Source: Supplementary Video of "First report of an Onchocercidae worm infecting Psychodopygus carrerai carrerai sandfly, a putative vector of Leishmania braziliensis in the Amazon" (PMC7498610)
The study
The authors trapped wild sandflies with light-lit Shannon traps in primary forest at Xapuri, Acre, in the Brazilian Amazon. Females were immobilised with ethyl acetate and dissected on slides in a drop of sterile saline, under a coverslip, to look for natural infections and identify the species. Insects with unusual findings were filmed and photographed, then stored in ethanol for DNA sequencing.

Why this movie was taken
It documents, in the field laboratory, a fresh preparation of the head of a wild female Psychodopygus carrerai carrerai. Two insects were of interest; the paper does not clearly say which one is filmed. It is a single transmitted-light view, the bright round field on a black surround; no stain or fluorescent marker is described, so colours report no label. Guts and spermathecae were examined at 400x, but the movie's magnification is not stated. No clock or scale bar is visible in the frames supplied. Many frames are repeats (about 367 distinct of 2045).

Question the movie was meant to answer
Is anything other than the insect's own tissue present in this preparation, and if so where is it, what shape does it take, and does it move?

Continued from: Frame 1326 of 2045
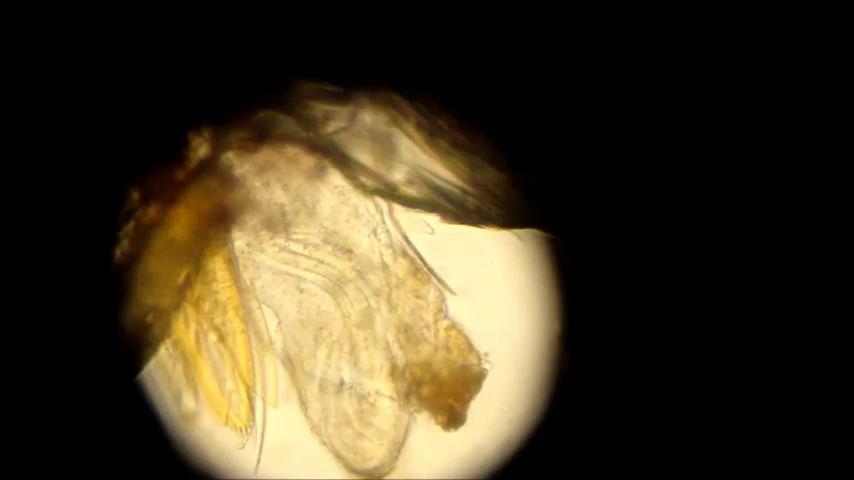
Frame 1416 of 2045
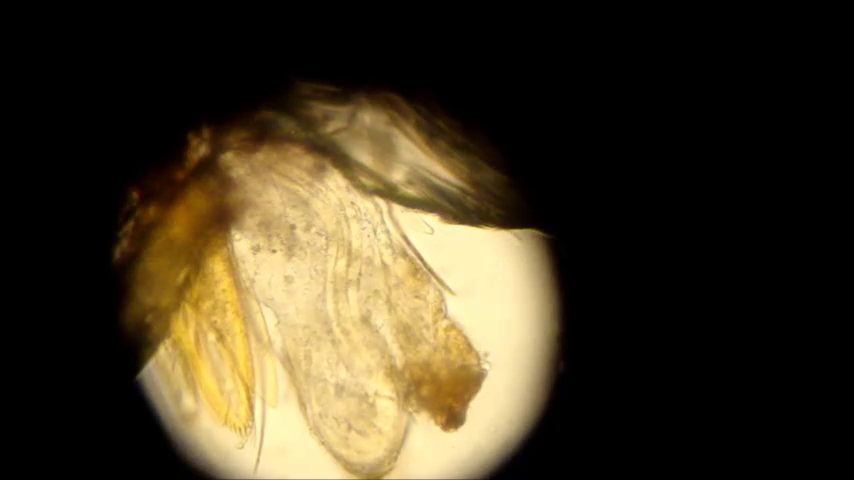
The larva has swung its arch up toward the base of the lobe, then settled into a slower bend along the side nearest the clump. The arch leaves mid-lobe quickly and rises against the upper shoulder. Dark granules come into view where it lay, probably uncovered as the body moved off, or carried into the space by displaced fluid. Its limbs then run down the clump side as three or four parallel lines. These hold nearly still before easing back toward the blades in a shallow S.

A fast sweep followed by a held posture suggests one side's muscles shorten strongly, then keep tension while the wall braces the body. The S-shape means neighbouring stretches bend in opposite directions, as in nematode undulation.

The nested curves in the tip loosen into short, broken marks, so that bend has probably withdrawn or rolled out of focus. A dark dot appears there and vanishes; it is probably a granule, not a worm's end. The upper limbs fade toward the dark cuticle, so the body may continue into the head. The tip stays closed, with no worm in the saline.

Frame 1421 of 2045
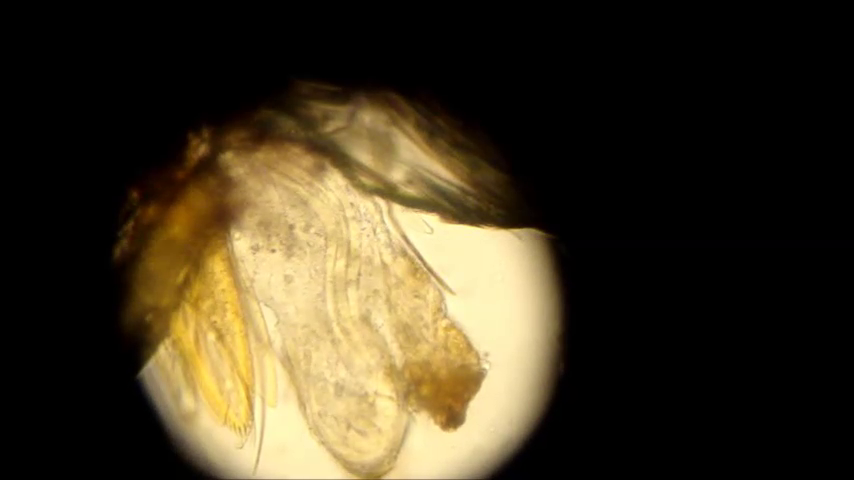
The larva holds its shallow S over these few frames, with no bend, slide or escape that stands out from the small differences between frames. Its parallel limbs still run down the clump side of the lobe and curve toward the tip, beside the same dark granules. The upper stretches are slightly easier to follow where they arch toward the dark cuticle. This is probably a small change of focus, since nearby granules sharpen too, but it modestly supports my suggestion that the body continues toward the head.

A brief hold does not mean the worm is tiring, because earlier pauses were followed by strong bends. Muscle tension may be keeping the curve against the lobe's wall, or the confined body may simply be resting in it. The tip still contains only short, broken marks and remains closed. No end is visible, and the clump, its loops, the slender process and the hook remain passive.

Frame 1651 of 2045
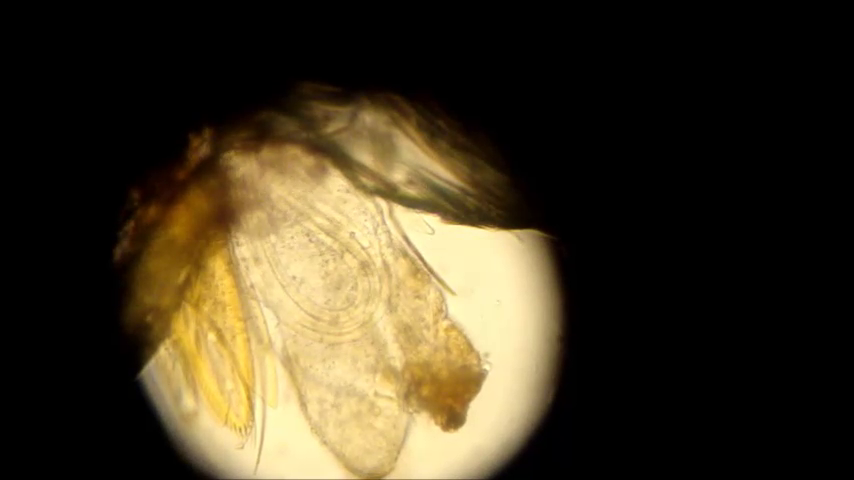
The larva breaks its hold and draws its bend from the tip up to mid-lobe, back toward the fly's head. Its limbs first leave the clump side and reappear nearer the blades, while a smooth U fills the tip. At the same time a narrow, round-topped outline rises headward along the blade side and merges into a broad, striped band. The U then retreats in uneven steps, nearly pausing partway, then finishing with a quick pull; in all it climbs about two-fifths of the lobe's length. It ends as a broad loop of nested, smooth curves, with limbs rising on both sides toward the dark cuticle. The blades, slender process and hook stay passive.

This is the clearest evidence yet of a long body folded into a hairpin. Several nested lines suggest more than one turn, though two worms lying together remain possible. The round top resembles those seen before earlier withdrawals; it could be a second bend facing the head or an end of the worm. Local muscle contraction probably reshapes the bend while the limbs slide against the wall, drawing the body headward.

The tip narrows slightly as it empties, supporting a wall that yields a little to the worm. Early in the retreat, a dark speck stays near the tip as the bend pulls away, favouring a loose granule. No certain end, and no escape, is visible.

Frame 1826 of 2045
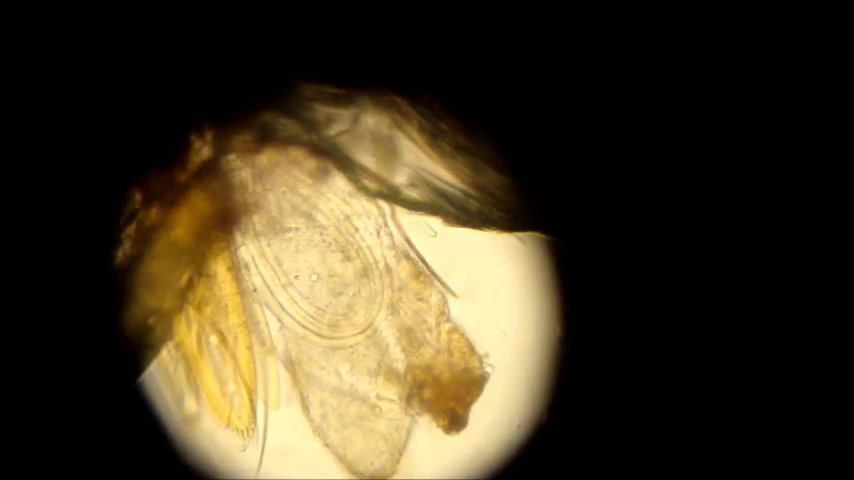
The larva keeps its folded body at mid-lobe, and the loop barely travels or opens. Its clump-side limbs draw slowly inward, by roughly a twentieth of the loop's width, so the nested curves look more upright; they then ease back to where they began. The limbs nearest the blades hardly move, the bottom of the loop sinks only slightly at the end, and the clear gap outside the blade-side wall does not narrow, so the loop is not pressing that wall outward.

A small inward pull that is undone without any sliding suggests a low, changing muscle tension around a held bend. The pressurised body and elastic cuticle could return the curve once the muscle relaxes; active shortening on the outer side could do the same.

By the end the outer limb can be followed up the blade side, and at least two smooth, pale bands run side by side around the bend, so the body makes more than one turn, or two worms lie together. A slight roll or sharper focus probably reveals them, along with the bright round body inside the loop, likely a droplet or granule. No end or escape is visible.

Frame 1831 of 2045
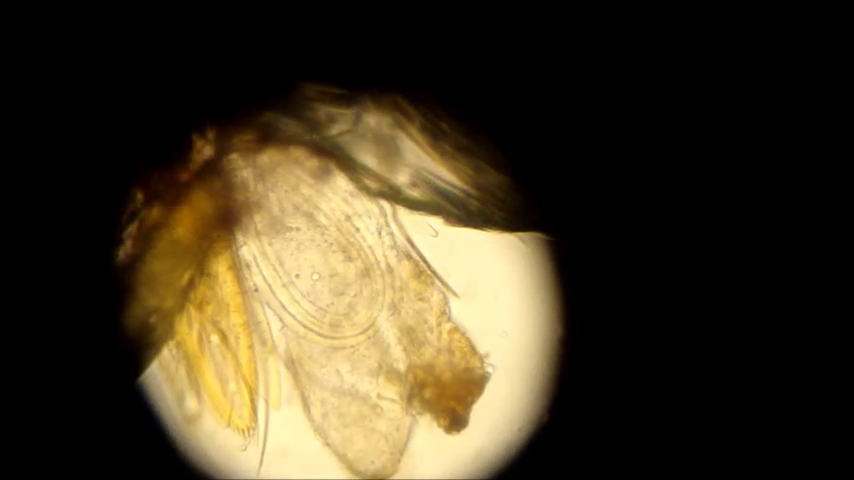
The larva holds its loop at mid-lobe over these few frames, with no further change of shape or sliding. Its side-by-side bands keep their curve and spacing, and the bottom of the loop stays level with the same surrounding tissue. The bright round body and the dark granule beside it also stay together inside the loop, sharing only the small drift of the whole view. The dark granule looks rounder and clearer, which fits a slight focus change better than movement.

The pause means the slow inward and outward easing of the loop has stopped or become too slow to register here. Probably the body's elastic stiffness, internal pressure and any remaining muscle tension are balanced against the lobe's wall. Such holds have been followed by strong bends before, so this one says little about the larva's vigour. The limbs still fade toward the dark cuticle without showing an end, and the tip remains closed and granular, with no worm in the saline.

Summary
A blood feeder's mouthparts can serve as an exit for parasites: in mosquitoes carrying filariae, infective larvae reach the proboscis and leave through its tip or sheath during a bite (PMC7789620). Here the fly's toothed blades and cuticle stay passive while something long moves inside a soft lobe, probably the labium or another thin-walled mouthpart. Its contents begin to shift by frames 26–31, move clearly by 41 and reverse by 96. A loop fills the tip by 336, and by 566 long, smooth bands have swept through the lobe and bulged its wall, almost certainly a living nematode larva. A hairpin bend then slides up and down (567–791). From about 840 paired bands glide toward the clump, slowly and despite some focus changes, then swing back fast just before 1096. The body bows one way, then arches the other by 1326, as alternating muscle contraction on opposite sides would produce. After a held S-shape (1416–1421), the bend withdraws headward by 1651 and is held at mid-lobe through 1831 with only a slight inward and outward easing. No exit was seen.

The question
The movie answers this largely, but not fully. Something besides passive insect tissue is present: a long, slender, smooth-sided, cylindrical body, folded inside the pale lobe beside the toothed blades. It bends, slides and coils while neighbouring structures stay still. Frame 1326 shows the arch and nested curves in the tip; frame 1831 shows side-by-side bands looping at mid-lobe with the tip emptied. Frames 1–31 show shifting contents but no identifiable worm. No end could be identified with certainty: a narrow, round-topped outline seen around 31, 585 and 1433 could be an end or a second bend. Species, stage, true length and number of worms therefore remain open. Only tiny specks drift in the saline, with no worm, but opaque cuticle and the brown clump could hide more.

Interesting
The bend reached the tip repeatedly, yet the larva stayed inside. In mosquitoes, warming to 37 °C in buffer brings filarial larvae out (PMC7789620). Perhaps this lobe also holds until a bite's warmth, wetting or bending opens it, though this is a guess, since the coverslip and dissection may have changed position and behaviour. Warming intact infected heads in saline, with unwarmed controls, would test it.

The larva pushes on its host: around 430 its bow closed nearly half of the clear gap outside the wall, which then recovered, and the loop at 1831 spans most of the lobe's width. A parasite this large could impair feeding or distort the mouthparts. I am fairly sure of the force and the folding, but not of one worm rather than two. Releasing and measuring the larvae, then comparing blood intake in infected and uninfected flies, would address both.

At 41–106 a loose round body moved toward the tip as the worm's arc drew headward, and headward as the arc returned. The lobe is probably a nearly closed, fluid-filled pocket that the worm stirs like a loose piston. Confidence is moderate, because one body was followed through one cycle. Tracking many granules against the bend at a known frame rate and higher magnification would test it.

